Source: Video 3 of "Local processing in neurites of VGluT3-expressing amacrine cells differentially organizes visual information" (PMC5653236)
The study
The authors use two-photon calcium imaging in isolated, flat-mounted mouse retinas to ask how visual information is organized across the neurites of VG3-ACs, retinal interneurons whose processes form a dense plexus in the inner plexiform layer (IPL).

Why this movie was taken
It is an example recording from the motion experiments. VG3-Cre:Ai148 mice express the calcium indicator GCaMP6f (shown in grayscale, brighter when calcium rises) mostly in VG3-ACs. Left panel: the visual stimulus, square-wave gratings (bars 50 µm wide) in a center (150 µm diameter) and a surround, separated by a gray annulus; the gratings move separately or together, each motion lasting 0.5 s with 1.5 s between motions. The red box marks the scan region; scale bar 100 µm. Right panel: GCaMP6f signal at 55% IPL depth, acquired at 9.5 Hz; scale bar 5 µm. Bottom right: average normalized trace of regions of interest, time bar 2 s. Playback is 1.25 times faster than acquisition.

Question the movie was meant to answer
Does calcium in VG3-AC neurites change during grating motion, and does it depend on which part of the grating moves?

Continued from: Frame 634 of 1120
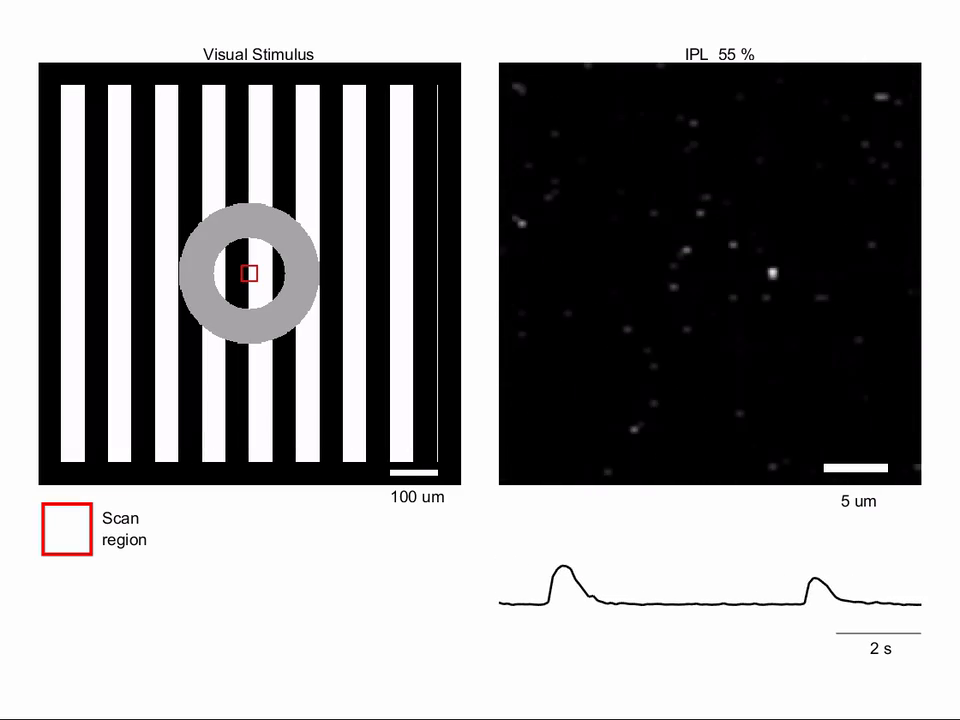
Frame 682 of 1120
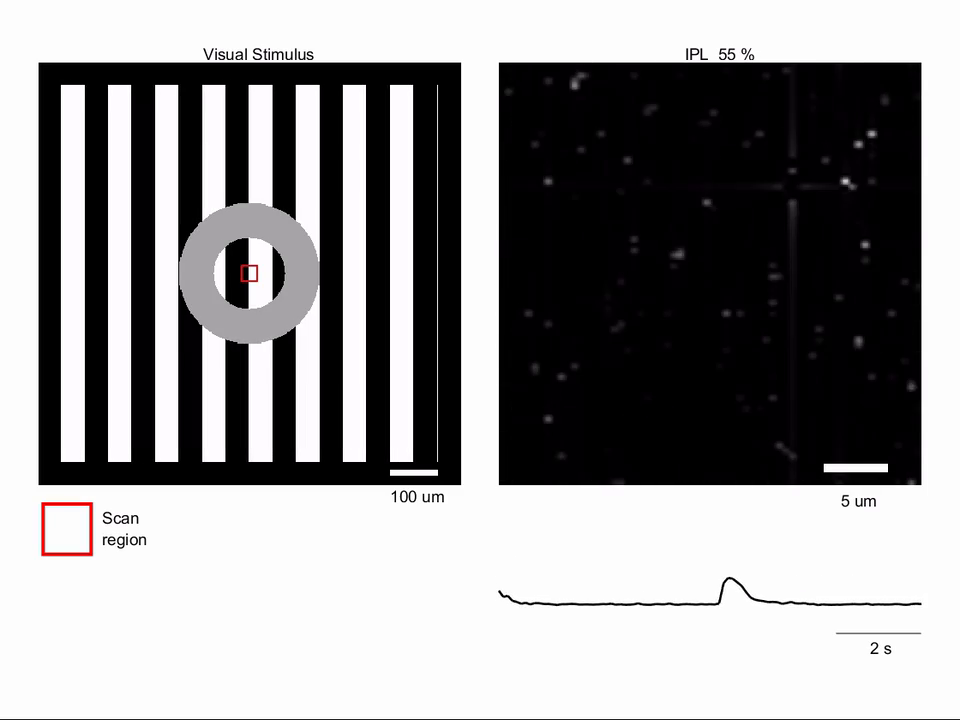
The VG3-AC neurites stay silent through another joint motion, after remaining near baseline for almost 2 s once the surround had stopped. Puncta flicker at shifting places and the average trace keeps only its usual ripple. This rules out a delayed rise in average calcium after the surround-only motion, including a rebound once any inhibition it recruited had ended. The bright punctum in the central cluster dims right away, so its glow was a brief local event or noise, not a sustained rise in calcium.

About 1 s before the end, center and surround bars shift in step and return, carrying a bright and then a dark bar over the patch as in the earlier joint rounds. The trace stays flat for roughly 0.8 s after the bars stop, by which time each center motion had evoked a large response. This is the fourth joint round and the third in a row without any average response, which again fits surround inhibition cancelling local bipolar drive. Several puncta toward one side are somewhat brighter now, but without any lift in the trace they do not establish a response. Center motion should come next, about 6 s after the last peak.

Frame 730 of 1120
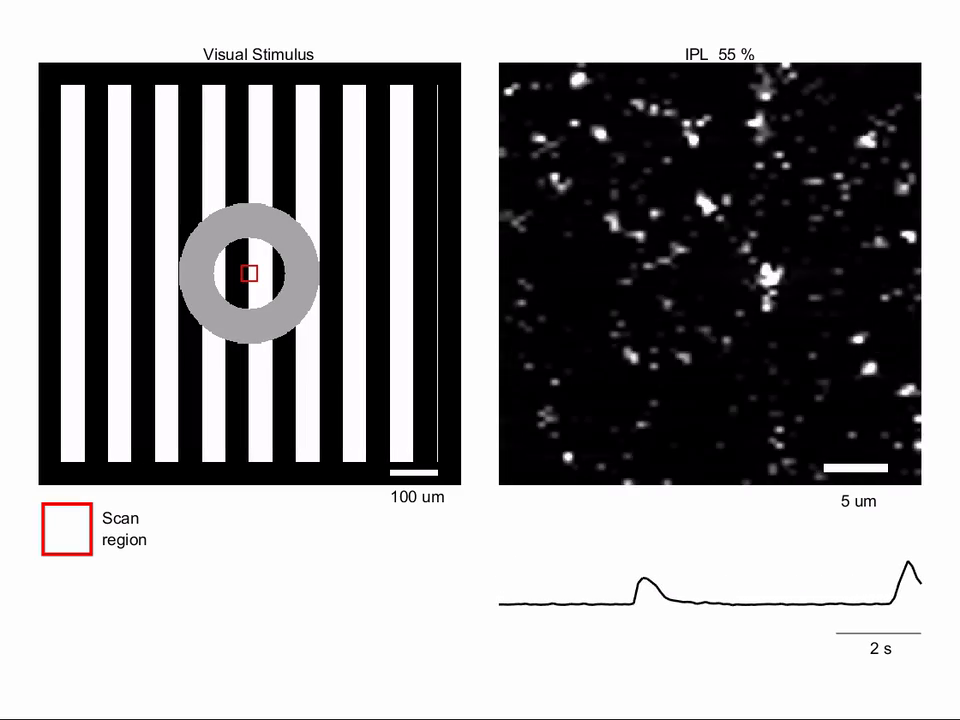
The VG3-AC neurites respond to center motion for the fourth time, about 6 s after the last peak, as the repeating order predicted. The center bars shift while the surround holds still, and the quiet plexus then lights up. The central cluster and a few other sites brighten first; within about 0.3 s, varicosities and short neurite segments are bright across the patch. The early sites may receive stronger bipolar glutamate input or simply have more indicator, though the patch is scanned point by point, so differences of about 0.1 s can also come from sampling. Calcium has already lost about half its rise roughly 0.3 s after the peak, and the central cluster remains among the brightest sites.

This peak is about 1.6 times the previous one, so depression or bleaching cannot be steadily eroding the response. The displayed bar positions are the same as before, which makes trial-to-trial variation in bipolar drive, or in the inhibition that opposes it, the more likely cause. The rise also takes about 0.4 s, longer than last time, possibly because excitation lasted longer. Repeated recovery strengthens the case that center motion reliably drives these neurites.

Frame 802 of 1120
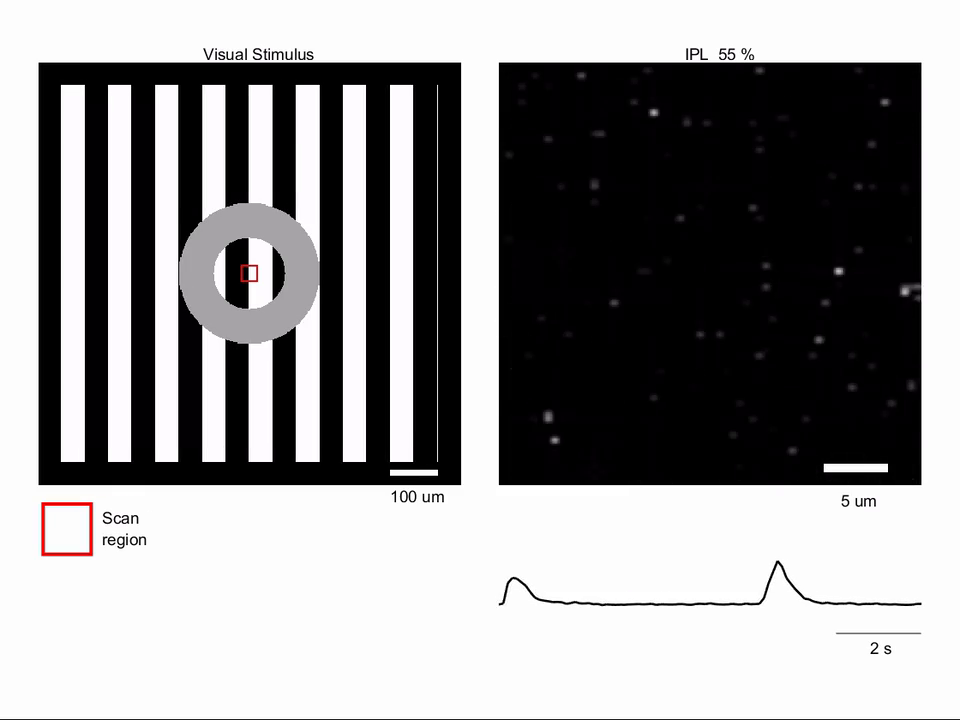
The VG3-AC neurites clear the calcium from their fourth center-motion response and then stay at rest through another round of surround-only motion. The average trace loses half its height within about 0.3 s of the peak and reaches baseline roughly 0.9 s after it, without the long tail of the smaller third response. A larger calcium load is therefore not cleared more slowly here, so the earlier tail probably reflected lingering input at a few sites more than saturated extrusion or buffering.

After that decay, the surround bars shift and return while the center holds still. The plexus shows only resting flicker and the trace stays flat for about the next 2 s, leaving no sign of delayed excitation or rebound. A spot near one edge is faintly bright more than once, at a place also lit during the response, so it may be a real varicosity. Joint motion is due about now, but no joint bar movement is visible yet.

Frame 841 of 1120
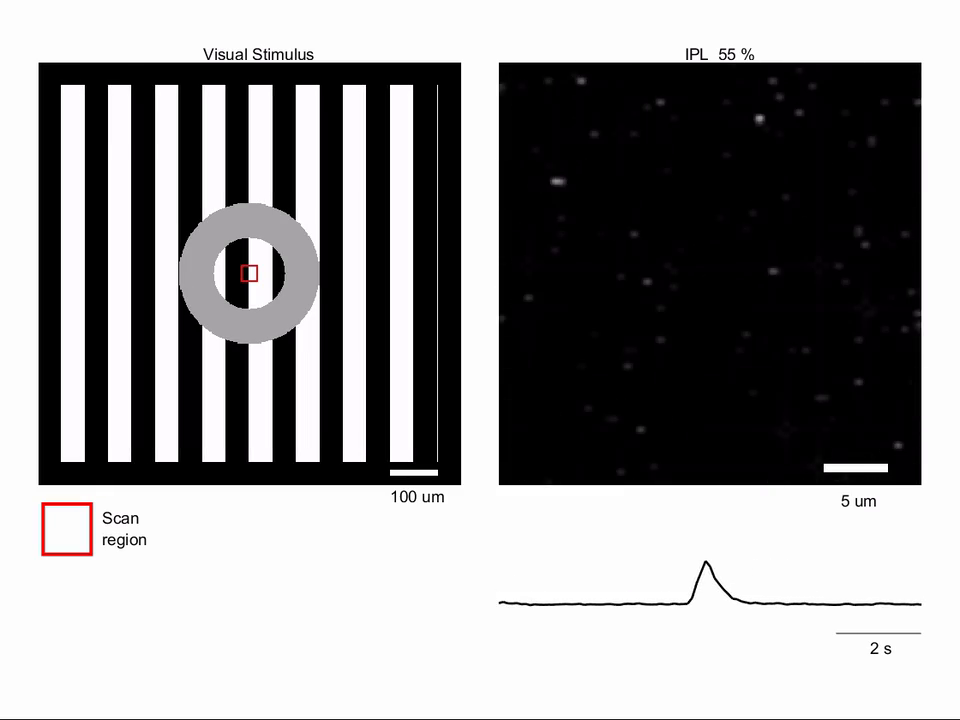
The VG3-AC neurites again fail to respond when center and surround move together. Early in this roughly 1.7 s interval, both sets of bars shift in step, carrying a bright and then a dark bar over the whole scanned patch, then return. The average trace stays flat for about 1.4 s after that shift, with a ripple no larger than before, while puncta flicker at changing places. The edge spot I suggested might be a varicosity does not stay bright, so its glow was brief, although it lies at a place that lit up in all four center responses.

This test closely follows the strong fourth center response, so the plexus still had working bipolar input and calcium channels. The silence therefore fits active suppression by the moving surround, probably through widefield amacrine inhibition. Because it has to counter bipolar drive as that drive arises, such inhibition must arrive quickly. In voltage recordings it depends on spiking amacrine cells: blocking sodium channels lets VG3-ACs depolarize to joint motion (PMC4467229). Only the first joint round coincided with a small hump, and that began before the bars moved, so suppression may have been effective from the start. Center motion is due in about 1 s.

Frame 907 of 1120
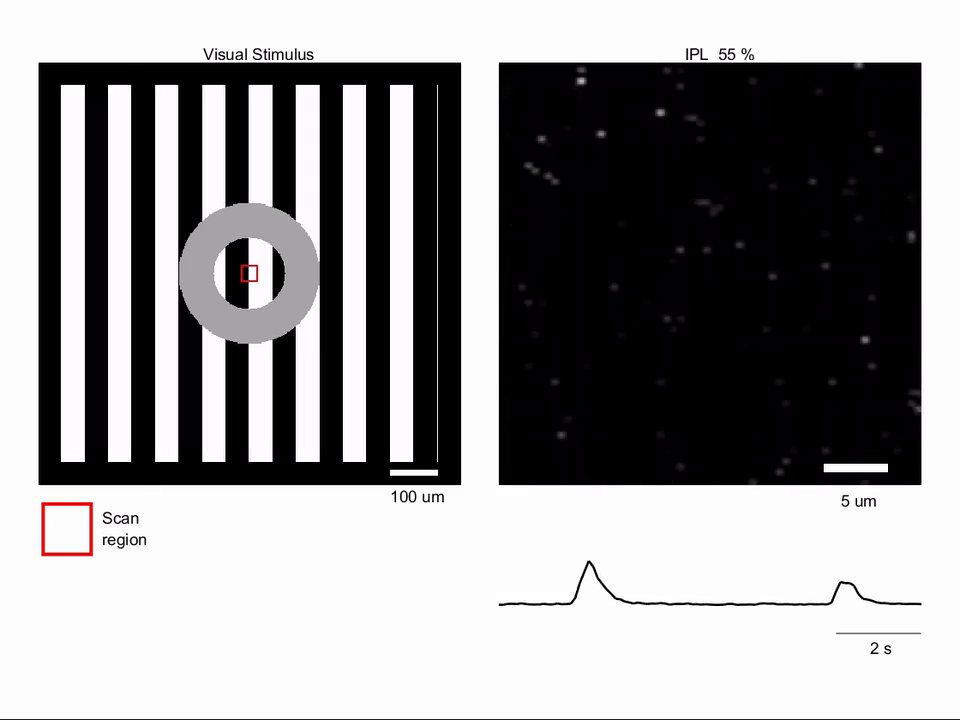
The VG3-AC neurites give their fifth large calcium response to center motion, on schedule about 6 s after the fourth, then clear it and rest. The center bars shift while the surround holds still, and calcium rises about 0.3 s after the shift begins. Neurite segments near one corner and the central cluster are among the first to light, the rest of the patch follows within about 0.1 s, and most sites dim within about half a second. The central cluster was also early in the fourth response, so it may receive strong bipolar input or hold more indicator, but a lead of one scan could come from sampling.

The average trace rises in about 0.2 s, holds a brief plateau, and reaches only about half the fourth peak, the smallest of the five. The displayed bars take the same positions each time, so the decline must arise elsewhere. Synaptic depression, calcium channel inactivation or bleaching may contribute, but the large fourth response shows that none of them acts alone.

The surround bars shift alone near the end, and the trace is still flat, though only about a third of a second has passed.

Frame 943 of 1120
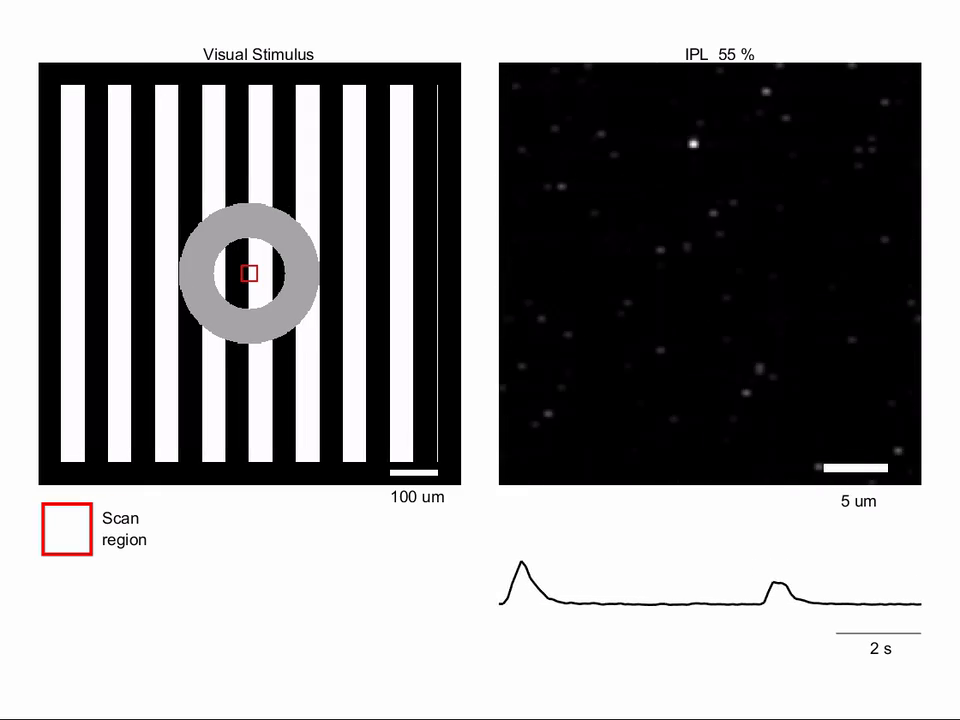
The VG3-AC neurites stay at rest for about 1.8 s after the surround moved alone. The average trace remains at baseline with only its usual ripple, so the fifth round of surround motion again evokes neither a delayed calcium rise nor a rebound. Bipolar cells under the still center have no contrast change to signal, and those outside it evidently do not drive these neurites enough to open many calcium channels. Any inhibition the surround recruits would again be hidden by the low resting calcium.

Most puncta change position from moment to moment. The brightest one now lies at a place that lit up in every center response, so it may be a brief calcium event in a real varicosity, although a single flash could be noise. A small group near one corner of the patch is lit repeatedly, though faintly and at slightly shifting points. It could be a neurite with more indicator or higher resting calcium, but it does not lift the trace and is not a surround response.

The bars hold still throughout. If the order holds, joint motion is due about now.

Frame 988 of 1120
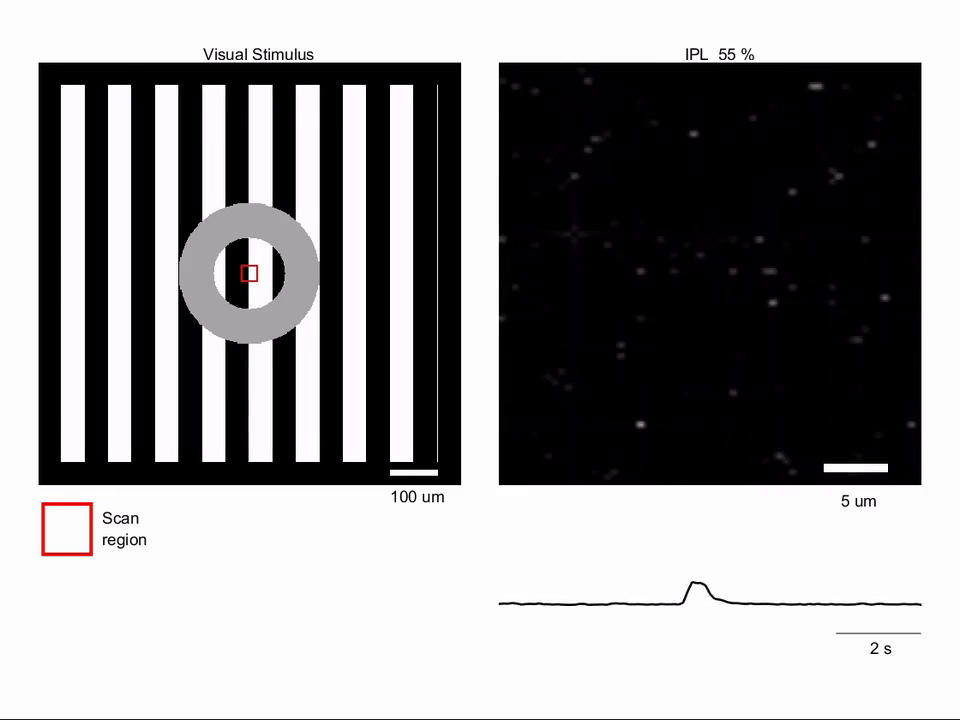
The VG3-AC neurites again stay silent when center and surround move together. Soon after the interval begins, both sets of bars shift in step, a bright and then a dark bar cover the whole patch, and the bars return. The average trace remains flat for about 1.5 s afterward, several times longer than center motion has needed to evoke its peak, and puncta flicker at changing places. After the small hump around the first joint round, which began before the bars moved, all five later rounds gave no measurable response.

Local bipolar cells must have seen large light changes, so widefield amacrine inhibition probably blocks their drive before calcium channels open widely. Declining responsiveness alone does not explain this, because earlier silent rounds fell between strong center responses. In other work, VG3-ACs excite ganglion cells sensitive to object motion (PMC4467229). Ignoring coherent motion, as eye movements produce, would suit that role. The sixth center response, due within about half a second, will test whether the neurites remain excitable.

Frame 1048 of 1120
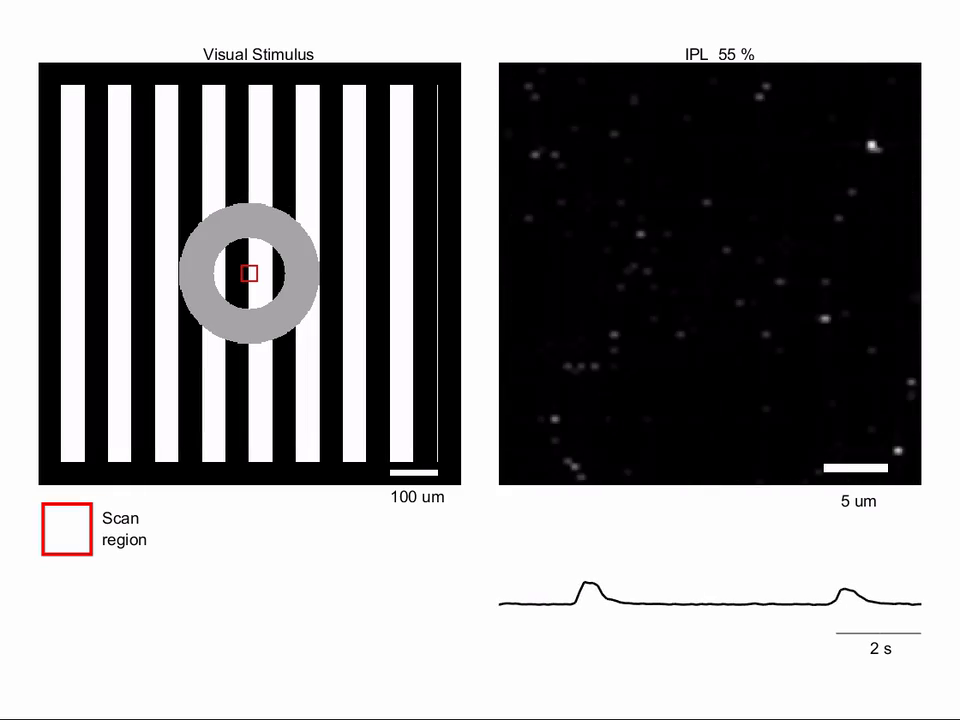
The VG3-AC neurites pass the test: center motion evokes a sixth calcium response, about 6 s after the fifth. The center bars shift while the surround holds still, and varicosities and short neurite segments then brighten together across the patch, the central cluster about one scan later than most this time. The plexus was therefore still excitable after the silent joint motion, which again points to suppression by the moving surround rather than exhausted bipolar input.

The average trace rises in about 0.3 s and is back at baseline roughly 0.9 s after its peak, with a few sites near one side outlasting most others. The peak is only about 70% of the fifth, the smallest yet. With the fourth as an exception, responses have tended to shrink although the bars repeat the same positions, so synaptic depression or calcium channel inactivation probably contributes. Bleaching can explain only a little, since the resting glow of the neurites has faded far less than the response.

The surround bars have just shifted alone, and the trace is still flat, though only about 0.3 s has passed. One site is bright again now, at a place also lit during the center responses, so it is probably a real varicosity.

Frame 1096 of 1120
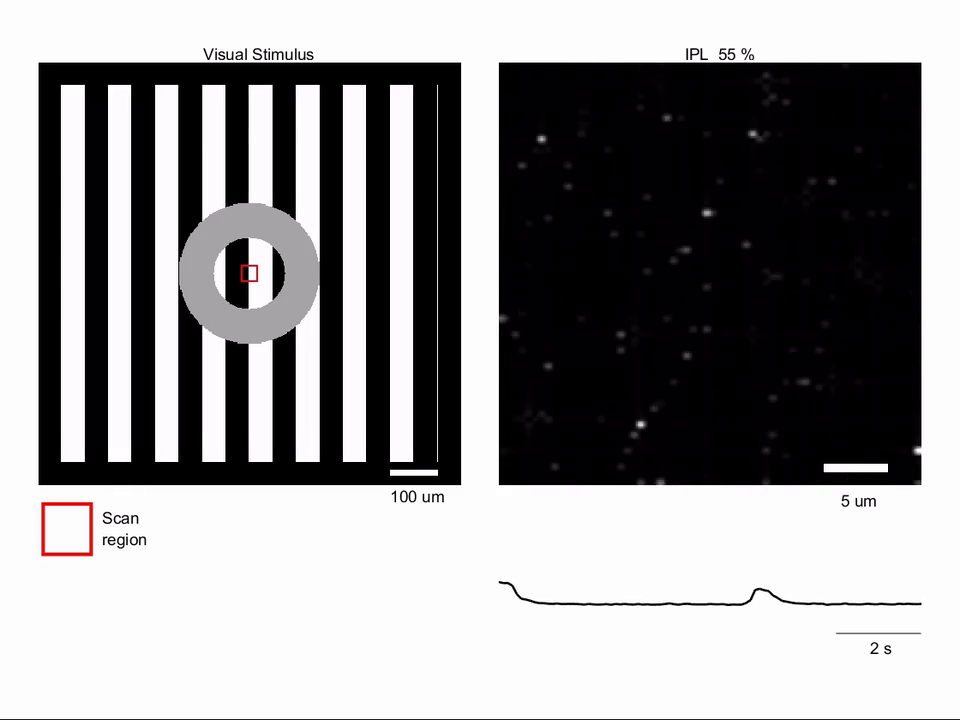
The VG3-AC neurites stay at rest for the 2 s after the surround moved alone, and calcium remains at baseline nearly 4 s after the sixth center-response peak. GCaMP6f flickers at changing places and the average trace keeps only its usual ripple. The sixth round of surround motion, which ended as this interval began, thus evokes neither a delayed rise nor a rebound. Under the still center, bipolar glutamate release is probably low and steady, leaving most calcium channels closed. Joint motion was due shortly before the current frame, but no bars move, so there is no seventh joint test.

The bright site I called a probable varicosity soon dims, as a brief calcium event or chance detections there would. Several puncta now line up in a short row that follows a strand lit during the center responses, so they may trace a neurite, but they appear only at this moment.

Across the movie, large calcium rises recur about every 6 s with center motion, its bars seen moving all six times. Surround motion alone evokes none, and joint motion gave no clear response beyond one small early hump that began before the bars moved, consistent with fast surround inhibition cancelling local bipolar drive.

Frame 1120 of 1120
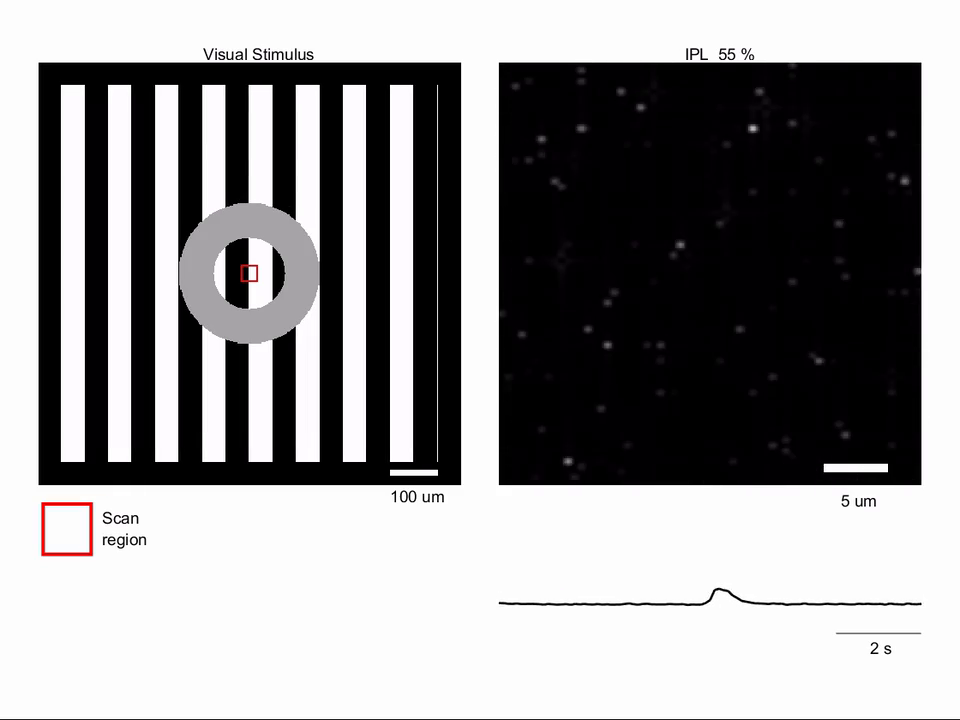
The VG3-AC neurites stay at rest for the final second or so, and the movie ends nearly 5 s after the sixth center-response peak with the average trace still flat. Resting GCaMP6f flickers at changing places. The row of puncta does not persist. It followed a strand that lights during center motion, so it was probably a few photons from a real neurite at rest and not a calcium event.

The bars hold still, and the joint motion due about a second ago never appeared, so the stimulus sequence seems to have ended after six rounds. This silence adds no test of surround suppression. It shows only that the plexus makes no large spontaneous calcium rise under a still grating, as expected if bipolar release is low and steady. The recording stops before the seventh center response would be due, so excitability is not rechecked here.

Average calcium in this patch thus depends on which part of the grating moves. Calcium alone cannot tell whether the inferred inhibition acts on bipolar terminals, the neurites or both.

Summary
VG3-AC neurites take up calcium when bipolar glutamate depolarizes them, and they release transmitter in turn, so GCaMP6f reports activity near their output. Times here are acquisition seconds from the trace's time bar (about 24 frames per second). The plexus rested for about 9 s under a still grating. Six cycles of joint, center and surround motion followed, one every 6 s. Center motion evoked large, patch-wide calcium rises peaking near 12, 18, 24, 30, 36 and 42 s, each starting 0.25 to 0.4 s after the bars moved and decaying within about 1 s. Joint motion (from about 10 s) evoked no clear average rise; a small hump around the first round began before the bars moved. Surround motion (from about 13.5 s) evoked none.

The likely circuit is local bipolar excitation, cancelled during joint motion by inhibition the moving surround recruits. In voltage recordings, VG3-ACs depolarize to center motion and hyperpolarize to joint or surround motion, and this suppression requires spiking amacrine cells (PMC4467229).

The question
The movie answers both parts clearly for this patch. Calcium rises during grating motion, and the rise depends on which part moves. Center bars shift alone near frames 279, 421, 563, 705, 851 and 993, and a peak follows each near 294, 435, 576, 722, 864 and 1008. Surround shifts near 323, 469, 611, 753, 899 and 1041 left the trace flat, as did joint shifts near 373, 515, 659, 803 and 945. Bright and dark bars both cross the patch in joint and center rounds, so contrast polarity does not explain the difference. It is one field at one depth, with fixed order, and it does not show where or how inhibition acts.

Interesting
1. Center responses vary although the displayed bars repeat the same positions: peaks are roughly 100, 85, 55, 90, 45 and 35% of the first. Bar phase is thus an unlikely cause. The resting neurite signal falls only about 15%, so bleaching is at most a small part. Synaptic depression or fluctuating inhibition may combine. The variation is clear, its cause uncertain. Randomize the order, vary the interval, and image glutamate with iGluSnFR.

2. The early hump came almost entirely from about six sites that lit together about 0.4 s before the first joint motion and again as it began, while the rest of the plexus stayed dark. They may belong to one spontaneously active cell or branch. Confidence is moderate that it was not simply a motion response, low that it was one cell. Sparse labelling, longer recordings without stimuli and direct stimulus timing would test this.

3. Sites differ slightly in timing: the central cluster was early in the fourth and fifth responses but late in the sixth, and some edge sites outlasted the rest. Neurites may respond to local bipolar input semi-independently, as the short spread of calcium signals measured elsewhere (about 16 µm, PMC10997783) would allow. Confidence is low, because many differences are near one scan (0.1 s) and the order was only partly repeatable. Faster imaging would test this.

